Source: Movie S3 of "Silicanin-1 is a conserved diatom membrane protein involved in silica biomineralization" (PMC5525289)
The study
The authors study Silicanin-1 (Sin1), a protein found in the silica of the diatom Thalassiosira pseudonana, and ask where it is in the cell during the cell cycle. The silica wall has two kinds of parts, valves and ring-shaped girdle bands, which are made inside the cell in silica deposition vesicles and then exported to the wall.

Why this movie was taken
It covers the period around girdle band formation. A live cell in agarose expresses Sin1-GFPc (Sin1 with GFP at its C-terminal end, green). PDMPO (blue) is a dye that accumulates in silica deposition vesicles and is trapped in newly made silica; it does not stain mature silica. Panels, left to right: bright-field (central plane), Sin1-GFPc, PDMPO, merged (overlap looks cyan). Fluorescence panels are projections of all planes. Frames are 3.5 min apart; the printed clock runs from 10.5 to 122.5 min, with 0 min set at the PDMPO maximum during the preceding valve formation. Scale bar 2 µm.

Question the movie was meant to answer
Where are the Sin1-GFPc and PDMPO signals around the time of girdle band formation, and do their location or brightness change over time?

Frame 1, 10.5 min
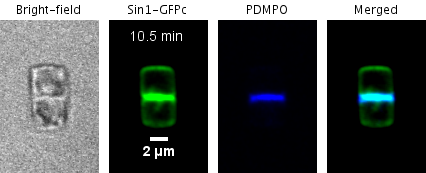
A *Thalassiosira pseudonana* cell lives in a silica case of two end valves joined by overlapping girdle bands. After cytokinesis inside the mother wall, each daughter makes a new valve in a flat silica deposition vesicle (SDV) under the cleavage plane, then exports it. Girdle bands form in separate SDVs along the cell's sides, extending the wall as the cell elongates. Sin1 is a single-pass protein of the SDV membrane [PMC6599040], so its GFP signal can report membrane as well as wall-associated protein, while PDMPO marks SDVs and freshly deposited silica. The movie asks whether Sin1 gathers with PDMPO when girdle bands form, as it might for valves.

Here the daughters are still paired back to back, with a partition between them in bright-field, and valve formation is just past its PDMPO peak. PDMPO is confined to that partition; the two sibling valves are too close to resolve. Sin1-GFPc is strongest in the same band but also outlines both daughters, where PDMPO is essentially absent. The longer recording of this same pair shows that this outline is new: Sin1 lay almost wholly in the valve band until 3.5 min, then appeared around the first daughter at 7.0 min and its sibling at 10.5 min. The valves have therefore probably just been exported, and the outline is probably plasma membrane that has received valve-SDV Sin1, as expected if the inner SDV membrane becomes plasma membrane [PMC9886994]. Neither marker shows a girdle-band structure yet.

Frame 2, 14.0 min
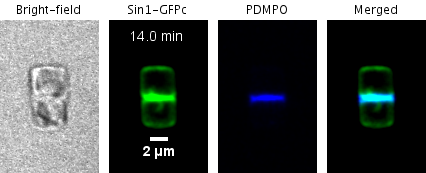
The daughters stay in the phase just after valve formation: over these 3.5 minutes PDMPO remains confined to the new valves at the partition, and no ring or side band has appeared to mark a girdle-band SDV. Steady PDMPO does not by itself mean that deposition continues, because dye trapped in fresh silica persists after the SDV has finished its work.

Sin1-GFPc also keeps its two pools, the strong one at the valves and the weaker outline around both daughters. Faint Sin1-GFPc also lies inside one daughter, close to the partition, where PDMPO is absent. Plastid autofluorescence is an unlikely source, because the other daughter's interior is almost dark although it too should hold plastids, and both interiors were almost dark minutes earlier in the longer recording of this pair. It is more likely protein in the secretory or endocytic pathway, moving to or from the valve region, but one interval gives no direction. In bright-field the cell contents have shifted and the partition is less crisp; a small focus change could explain this, so it is not evidence of valve export or daughter separation.

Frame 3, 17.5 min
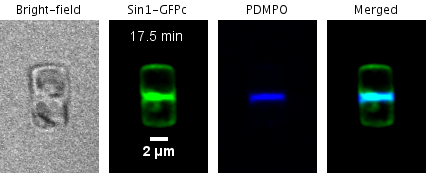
The daughters show no sign yet that either has begun a girdle band. PDMPO remains a single line at the partition, and no new silica signal appears along the sides. Sin1-GFPc keeps its strong valve pool and its weaker outline around both daughters, with little redistribution in this interval.

The internal Sin1-GFPc is the one part that looks different: it now forms a small rounded patch in one daughter, just beneath its new valve, while the other daughter's interior is almost dark. The lack of PDMPO there argues against a silica-filled SDV, and the other daughter's dark interior argues against plastid autofluorescence. An endomembrane compartment carrying Sin1 is a reasonable guess. The organelles, probably including chloroplasts, have also rearranged in bright-field, showing a mobile cytoplasm or a slight focus shift. The pair is slightly longer, by about 0.1 µm since 14.0 min, which would fit daughters beginning to expand as the old wall loosens its hold, though one small step is weak evidence.

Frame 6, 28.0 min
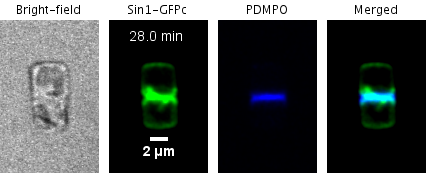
Sin1 is now leaving the cell outline and collecting at the margins of the new valves. Over about 10 minutes Sin1-GFPc has built up at the valve rims: first as a small shoulder on one side of the daughter that lacked the internal patch, then more strongly there and at the opposite rim, with shorter extensions into the sibling. Meanwhile the first daughter's outline loses about 40% of its signal at the far end and half along the sides, while the sibling's far end keeps its level, so uniform bleaching is not the explanation. PDMPO remains a straight line with only a slight rise beside it, not specific to the rims. Sin1 could be passing from plasma membrane into membrane where girdle-band SDVs will form, or be leaving the exported valves' membrane; neither is established.

The sibling's internal patch condensed into a compact spot, then became a faint streak beneath a bright bulge on the valve band, suggesting a mobile endomembrane compartment approaching or joining the valve region. The pair has lengthened by about 0.35 µm, or 5%, before any girdle band is visible, so this expansion probably uses overlap in the existing wall.

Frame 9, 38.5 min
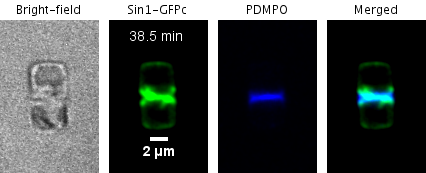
Sin1 continues to concentrate around the valve rims, with only a slow rise of PDMPO beside the valves. The Sin1-GFPc shoulders seen at 28 min persist and become better defined, so the valve band now flares at its edges into a rough bow-tie, most strongly in the daughter that first showed a shoulder. PDMPO is still dominated by one line, but its signal just off that line has crept up by roughly a quarter at the first daughter's rims and somewhat less between them and in the sibling. This could be early ring-shaped silica seen in projection or a little more depth in the valve signal. At parts of the valve edge PDMPO stands out without matching Sin1, so the two markers are no longer fully coincident there.

The sibling's internal Sin1 streak breaks into a spot, then fades toward the valve band, consistent with a moving endomembrane compartment, though its merger is not resolved. The rim pool could be membrane staged for girdle-band SDVs or Sin1 redistributed from the exported valves' membrane. The pair's lengthening slows to about 0.15 µm. A short line has appeared in bright-field at one side of the partition over the last two frames, perhaps the sibling valves beginning to part, but focus could also produce it.

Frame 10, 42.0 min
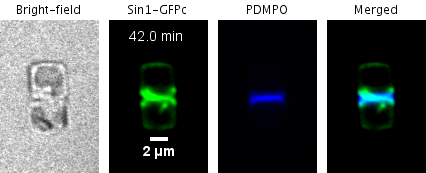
The sibling daughter again shows Sin1 inside the cell: a short bright streak with a spot at its inner end now lies just beneath its new valve, where 3.5 minutes ago the signal had faded into the valve band. This weakens my earlier suggestion that the compartment was joining the valve region for good. Sin1-bearing membrane is more likely coming and going there, as expected if a Golgi or endosomal compartment exchanges carriers with the valve zone. The direction of traffic is unresolved, and this may not be the same compartment as before.

The Sin1 pools at the valve rims persist in both daughters, so they are a lasting accumulation and not a passing cluster. PDMPO remains confined to the valve line at about the same brightness, and neither the rims nor the internal streak carries detectable new silica. Girdle-band deposition is therefore still not visible. The short bright-field line at one side of the partition also persists, but valve separation remains unproven.

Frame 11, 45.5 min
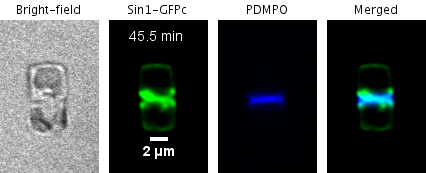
The two daughters' Sin1 pools are pulling away from the shared silica line at the valve edges. Sin1-GFPc now looks closer to an X, with arms reaching along the margins of both daughters, and between the arms PDMPO is left without matching Sin1, more clearly on one side than at 42 min. This fits Sin1-bearing membrane lying on the cytoplasmic side of each new valve, moving into the flanks while the silica stays put. It could be SDV membrane recovered after valve export or material being staged for girdle bands; the frames do not separate these.

PDMPO stays at the valves at similar brightness. Its ends look slightly broader, but that is too faint to call the first girdle-band silica. The sibling's internal streak has shortened back toward its valve, which again supports repeated exchange near the valve over one-way delivery. The bright-field line beside the partition persists, so a brief focus change is a less likely cause, though valve separation is still unproven.

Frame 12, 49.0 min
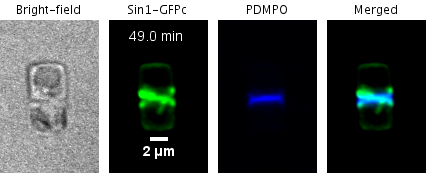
The sibling daughter is still exchanging Sin1-bearing membrane near its new valve: the internal streak that had shortened at 45.5 min again reaches obliquely from the valve band into the cytoplasm. This out-and-back behaviour over three frames fits a mobile endomembrane compartment or tubule staying beside the valve zone, though successive separate carriers would look the same. PDMPO is not detectable in it, so it is unlikely to be a silica-filled SDV.

The Sin1 pools at both daughters' rims hold their positions, so their spread along the flanks has not measurably advanced. PDMPO stays on the valve line at similar brightness, with the slight broadening at its ends persisting but not growing into a side band; girdle-band silica is still not evident. In bright-field, the line bounding the first daughter now runs farther across the partition. That modestly favours a distinct new valve face emerging between the daughters, but organelle movement or focus could also expose it.

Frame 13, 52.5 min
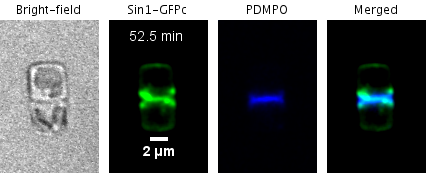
Sin1 now sits mainly at the valve edges in both daughters, with less of it over the middle of the new valves. The Sin1-GFPc pattern is a clearer X than at 49 min: the central band thins while the rim arms dim less overall, leaving more of the PDMPO line without matching Sin1. This fits Sin1-bearing membrane withdrawing from the finished valve faces toward the flanks, though Sin1 across the pair dips by nearly a tenth in this frame, so part of the thinning is not redistribution.

The sibling's internal streak has faded to a faint haze beneath its valve, another short-lived appearance that fits membrane exchange near the valve and not a stable structure. PDMPO stays strongest on the valve line, and the rim pools still carry no resolvable girdle-band silica. The first daughter's boundary persists in bright-field beside the partition, and the sibling's organelles, probably plastids, have rearranged; valve separation gains a little support but remains unproven.

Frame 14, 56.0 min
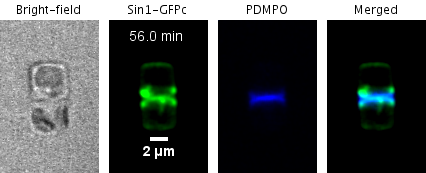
The first daughter is gathering its Sin1 into compact pools at the rim of its new valve. The pool on one flank has swollen into a bright knot and the opposite one has rounded into a spot, so the arms of the X now look more like beads set just off the silica line. Since these are projections, such paired spots could be a ring of Sin1-bearing membrane seen edge-on. That is where a first girdle band would be expected, and weak PDMPO from the flared ends of the valve line now reaches the rims, although the knot is not matched by a PDMPO peak. Membrane left from valve formation therefore remains possible.

Sin1 remains over the middle of the valves, with small bright spots toward the sibling, but the central band is no brighter than at 52.5 min while all four rims have recovered, so the shift toward the rims holds. The sibling's internal streak has reappeared beneath its valve, again favouring repeated exchange. PDMPO on the valve line is essentially unchanged. The first daughter's bright-field boundary is fainter as overall contrast drops, adding nothing firm about valve separation.

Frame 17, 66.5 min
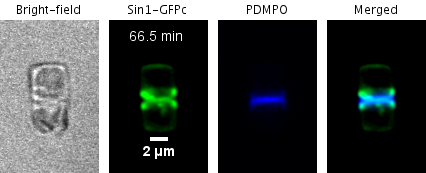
The first daughter's bright rim knot behaves like a mobile Sin1 compartment and not a fixed bead. It rounded up at 59.5 min, stretched inward along the new valve by 63 min, then thinned to a wedge tapering toward the valve centre. This suggests Sin1-bearing membrane moving between the rim and the valve face, so my 56 min reading of steady gathering into compact pools holds only for the opposite rim, where the spot persists. The sibling's rim pool on the knot's side brightened at 63 min and then fell back, a transient change. Its internal streak is now fainter and more broken up.

PDMPO keeps its valve line, with no separate side band. Its slightly flared ends overlap the rim pools in part, especially in the sibling. Early girdle-band silica or curved valve edges could both explain this. Bright-field now shows several lines across the partition, which further supports two distinct valve faces, though focus may contribute.

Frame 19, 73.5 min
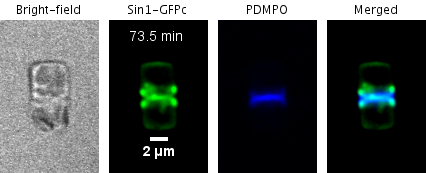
Each daughter now holds Sin1 in a pair of compact spots at its new valve's rim, as expected for two rings of Sin1-bearing membrane seen edge-on, though continuous rings are not resolved. In the first daughter, the wedge rounded into a large knot at 70 min, then resolved into a smaller rim spot and a separate irregular patch of Sin1-GFPc reaching into the cytoplasm. This revises my 66.5 min reading: a stable rim pool probably persisted there while a mobile endomembrane compartment overlapped it. The patch, largely without PDMPO, resembles the sibling's internal streak, which also persists, so both daughters may be trafficking Sin1 beside their valves, whether by delivery or retrieval.

PDMPO keeps its valve line at similar brightness. Its flared ends are perhaps slightly clearer and still overlap the sibling's spots best, but no separate side band has appeared, so girdle-band silica remains unproven. The bright-field partition lines blurred and then partly returned, adding nothing firm about valve separation.

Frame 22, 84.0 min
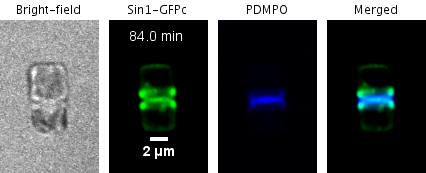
Both daughters are now holding a stable Sin1 pool at the new valve's rim while other Sin1-bearing membrane keeps moving beside it. The four rim spots stay in place for about 10 minutes and end rounder and slightly fuller, and weak Sin1-GFPc extends between the first daughter's pair. That is what a ring of membrane around the cell would give in projection, so it modestly strengthens the two-ring reading.

The first daughter's cytoplasmic patch drew out into a spot on an oblique strand by 77 min, regrouped into a wedge against the rim, then shrank to a small projection. The sibling's streak also persists with changing shape. This back-and-forth suggests dynamic endomembrane exchange near the valve, though whether it feeds the rim is unknown.

PDMPO remains strongest on the valve line. Its flared ends partly overlap spots in both daughters and have strengthened by about a third since 45.5 min, while the unclipped ends of the valve line have not brightened. Glow or fixed curvature of the valves would not give that rise by itself, so slow loading of girdle-band silica becomes the better explanation, although no separate band is resolved.

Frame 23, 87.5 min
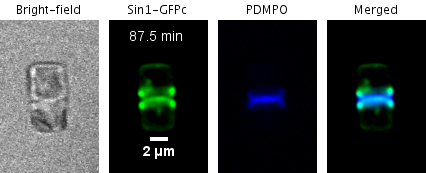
Both daughters appear to be loading girdle-band silica at the new valve's rim. The ends of the PDMPO line reach further along both flanks than at 84 min, giving it a clear H shape, and its arms overlap all four Sin1-GFPc rim spots. PDMPO labels new silica, so overlap at four matching places favours paired girdle-band SDVs over leftover membrane alone. The step is about a tenth, partly shared with the cells' diffuse PDMPO signal, so it continues the slow rise and does not mark a sudden start. The arms are still much dimmer than the valve line. Another SDV-membrane protein, TpSAP3, follows an entire forming girdle band in this species [PMC5647440], so ring-shaped Sin1 here would not be surprising.

The Sin1 rim spots hold their places, and each daughter's pair is joined by a Sin1 line, as two rings seen edge-on would give, although Sin1 left on the valve faces would look similar. The first daughter's patch again extends into the cytoplasm and the sibling's streak has condensed near the middle of its valve; both lack clear PDMPO, so membrane exchange evidently continues. The first daughter's boundary is more continuous in bright-field, modestly supporting a distinct valve face.

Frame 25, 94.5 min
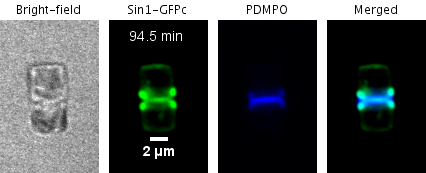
Both daughters keep the rim pattern expected of girdle-band formation, and it strengthens slightly in the first daughter. The PDMPO arms at the valve edges dip at 91 min and recover by 94.5 min to about a tenth above their 87.5 min level in the first daughter, with little change in the sibling, and still overlap the four Sin1-GFPc spots. The H shape was therefore not a passing flicker. The arms have not separated from the valve line, so a finished band cannot be distinguished from curved valve edges by shape alone, though fixed edges would not brighten.

The Sin1 rim spots stay in place and look slightly fuller, most evenly along one flank of both daughters. Sin1 between them now lies mostly in one central line with oblique arms, so the separate lines I read as joining each pair at 87.5 min are not reliable evidence for rings. The first daughter's cytoplasmic patch spread into a haze by 91 min and then faded, while the sibling's streak shrank to a faint spot deeper inside. Inward retrieval or turnover near the valve could explain this. Organelles, probably plastids, have rearranged in both daughters, showing continued cytoplasmic movement unless focus shifted.

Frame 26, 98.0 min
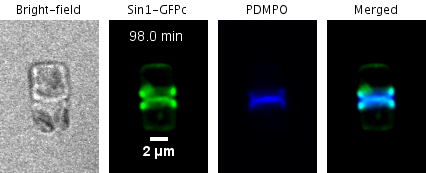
Silica at the rims reaches its strongest PDMPO signal so far while both cell outlines hold very little Sin1. The PDMPO arms rise by about 5 to 15% in 3.5 minutes, and the fainter PDMPO between each pair of arms also rises, as the front and back of a ring would do in projection. This continues the slow climb at the rims and suits girdle-band silica more than fixed valve edges.

The first daughter is again moving Sin1-bearing membrane beside its rim. The cytoplasmic patch that had faded by 94.5 min is back as a diffuse wedge against the same rim spot, reaching inward without matching PDMPO. Its loss was therefore temporary, which weakens the idea of one-way retrieval and favours repeated exchange close to the rim. The sibling keeps only a faint Sin1 spot deeper in its cytoplasm. The four Sin1 rim spots hold position, and Sin1-GFPc again spans the first daughter between its pair, separate from the brighter central line. A ring could give this, but its coming and going limits the inference. Bright-field shows the first daughter's boundary nearly closed at the partition, supporting a distinct valve face, while the sibling's probable plastids have rearranged.

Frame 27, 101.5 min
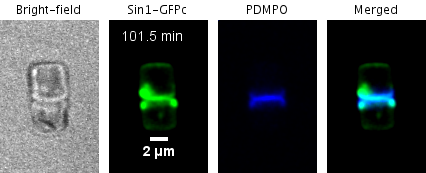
The first daughter abruptly reorganises the Sin1 at its new valve's rim, while its sibling does not. In 3.5 minutes one of its rim spots disappears, as does the Sin1-GFPc spanning the pair, and the opposite spot swells into a large bright knot with a lobe reaching into the cytoplasm. The sibling keeps both spots, so bleaching or a focus change is unlikely. Joint loss of the far spot and the span suggests one connected structure, probably a ring, gathering to one side. The central Sin1 line brightens by about a third and Sin1 begins to rise faintly along the side above the emptied rim, so some protein may have passed into valve-side and plasma membrane.

PDMPO falls in the same interval at both of this daughter's rims, by about a quarter to a third, and hardly changes in the sibling. It falls even where the Sin1 knot grows, so the knot is not a silica-filled SDV and the fall is not Sin1 signal leaking into the dye channel. A girdle-band SDV opening to the outside would lose free dye while keeping dye trapped in silica, and the PDMPO that remains fits this, although export itself is not resolved. My earlier description of this rim pool as stable no longer holds.

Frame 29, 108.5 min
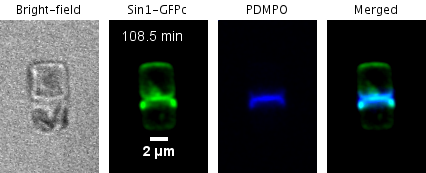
The first daughter empties its rim of Sin1 and gains Sin1 around its whole outline, as expected if the membrane of a girdle-band SDV had fused with the plasma membrane. The large knot collapses within 3.5 minutes, while Sin1-GFPc rises along the sides and especially at the far end, where it climbs slightly further by 108.5 min. The sibling keeps both rim spots and its dim outline, so a change in illumination is unlikely. Lateral diffusion in the plasma membrane could cover a few micrometres in this time, though vesicle delivery is also possible. The longer recording of this pair shows the same one-step jump of Sin1 from valve band to outline at 7.0 min, just after the valve PDMPO peak. In valve export generally, the inner SDV membrane becomes plasma membrane [PMC9886994]; a girdle band may follow the same rule.

The patch left inside moves from the rim to a wedge beneath the valve's middle, so some Sin1 probably remains in, or returns to, endomembranes. PDMPO stays at its lowered level at the emptied rims without matching Sin1, while the sibling's arms stay bright, consistent with exported silica staying behind. No separate band is resolved, so girdle-band export is well supported but not directly seen.

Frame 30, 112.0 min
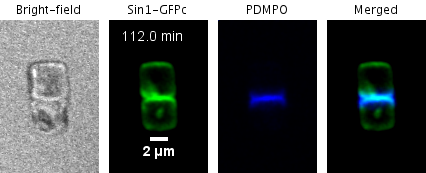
The sibling now goes through the same Sin1 switch as the first daughter, about 7 to 10 minutes later. Both of its rim spots and the weak Sin1-GFPc between them vanish within one interval, while Sin1 rises along its sides and far end, in an outline that was dim until now. Simultaneous loss at opposite rims suggests one connected ring-shaped structure. Repetition in a second cell strengthens the idea that girdle-band SDV membrane fuses with the plasma membrane and releases its Sin1 there; the lag suggests each daughter times this for itself.

The sibling's rim PDMPO drops by about a quarter to a third in the same interval, as the first daughter's did when its own rim pool broke up. The dye therefore changes with Sin1 in each daughter separately, which fits an SDV lumen opening and losing its free dye. The dim PDMPO that remains fits silica left in the wall, but a separate band is still unresolved.

The sibling's internal spot also brightens and the central Sin1 line intensifies, so some protein may be entering endomembranes or the valve-side membrane. The one-sided gathering seen in the first daughter is absent here, so it is either not required or too fast to catch. The first daughter's patch has spread back toward one flank.

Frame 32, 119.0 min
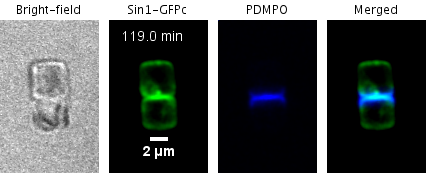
Both daughters have settled into the state after the switch: Sin1 stays spread around their outlines, and neither rebuilds rim spots within 7 minutes. The persistence of the sibling's brighter sides and far end shows a lasting relocation, as expected if girdle-band SDV membrane has become part of the plasma membrane. No second girdle band is evidently starting. The pair, whose length had been steady since about 45 min, is now about 0.15 µm longer than at 108.5 min. The gain is small, but it would fit a new band allowing the cells to extend.

The sibling's internal Sin1 spot dims by 115.5 min and is only a haze by 119 min, so its brightening at 112 min was temporary. The first daughter's wedge loosens into faint strands beside its valve, with a small bright point on the valve line, consistent with continued endomembrane exchange there. The central Sin1 line stays strong, probably in membrane beneath the valves.

PDMPO is essentially unchanged, holding the lower level reached at 112 min, with its faint arms still at the Sin1-poor rims. That fits silica left behind in the wall, though curved valve edges may contribute to what remains. The sibling's probable plastids keep rearranging.

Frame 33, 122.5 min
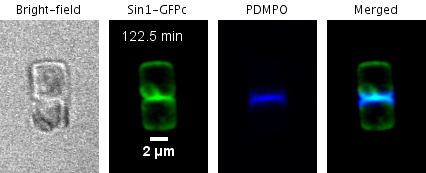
The first daughter regroups the Sin1 left inside it, while both daughters keep the protein spread around their outlines. The faint strands of 119 min become a rounded patch with a brighter edge and dimmer middle, pressed against one flank and joined to the valve line. PDMPO does not fill it, so it is more likely an endomembrane compartment, perhaps endosomal or Golgi-derived, than a new silica-filled SDV. It lies on one side only, so a second girdle band is not evident. The sibling keeps just a faint internal haze.

PDMPO still marks the valve line, with dim arms at the Sin1-poor rims. Across the movie, then, Sin1 gathered at the rims as weak PDMPO slowly built up there. In each daughter separately, rim PDMPO then fell by about a quarter to a third as the rim pool broke up and Sin1 left for the cell outline, while the rest of the dye stayed. That favours girdle-band SDV membrane joining the plasma membrane as its silica is exported, although no separate band was ever resolved. The first daughter's more continuous bright-field boundary supports a distinct valve face. The pair remains attached but has lengthened from about 6.8 to 7.7 µm, most of it before 45 min and a little after the switch.

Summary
Diatom silica is made in membrane-bound SDVs and exported to the wall. PDMPO follows new silica, while Sin1-GFPc can also report membrane. At 10.5 min both markers coincide at the two new, still paired valves, and Sin1 also outlines both daughters; the longer recording of this pair shows that this outline appeared only at 7.0 and 10.5 min, probably at valve export. By 28-42 min the outline has dimmed and Sin1 has gathered at the valve rims. Rim spots sharpen into two pairs by 73.5 min, possibly rings seen edge-on. PDMPO beside the valves rises slowly from about 28 min, flares at the rims from about 45 min and peaks at 98 min, suggesting girdle-band silica. The first daughter then loses its rim Sin1 at 101.5-108.5 min and the sibling at 112 min. Rim PDMPO drops by about a quarter to a third in each, and Sin1 rises around each outline, as expected if SDV membrane joined the plasma membrane as silica was exported. The pair lengthens by 13%, from about 6.8 to 7.7 µm: mostly by 42 min, then slightly after the switch.

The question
The movie answers this clearly for Sin1 and partly for girdle-band silica. Sin1-GFPc moves from the valve band and outline (10.5 min) to the valve rims (42-98 min), then largely to the outline, leaving a central line and an internal patch (122.5 min). PDMPO stays brightest on the valve line, whose core is clipped in the display, so its own changes are hard to judge. Its dim rim arms roughly double from 45 to 98 min, overlap the four Sin1 spots best at 87.5-98 min, then fall by a quarter to a third but remain after Sin1 leaves. Thus the markers probably coincide during girdle-band formation and separate afterwards. No separate band or export event is resolved, and curved valve edges could contribute to the arms, though not easily to their rise and stepwise fall. One pair is shown.

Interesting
1. Rim PDMPO falls at 101.5 min in the first daughter and at 112 min in the sibling, each time as that daughter's Sin1 ring breaks up. The timing is clear; the likely cause is loss of free dye when the SDV opens, with the rest trapped in silica. A pH-sensitive lumen marker, or washing out PDMPO before the switch, would test this.

2. The daughters switch about 7-10 min apart although they share a wall, and the same daughter also went first at valve formation, by 3.5 min. Each may time export itself, with ring-wide fusion emptying both rims together. The lag is clear in this pair; autonomy is a guess. Valve export turns inner SDV membrane into plasma membrane and discards the outer membrane [PMC9886994]; whether girdle bands do so is open. Faster 3D imaging of many pairs, with a plasma-membrane marker and photobleaching, could test timing, fusion and spread.

3. Sin1 patches without clear PDMPO repeatedly form and disperse beside the valves, and one persists after the switch. They may be Golgi or endosomes exchanging Sin1; identity and direction are uncertain. Plastid autofluorescence is unlikely, since the cells' interiors are nearly dark at other times. TpSAP3, another SDV-membrane protein, is also seen in intracellular vesicles of unknown role [PMC5647440]. Organelle markers and trafficking inhibitors would help.

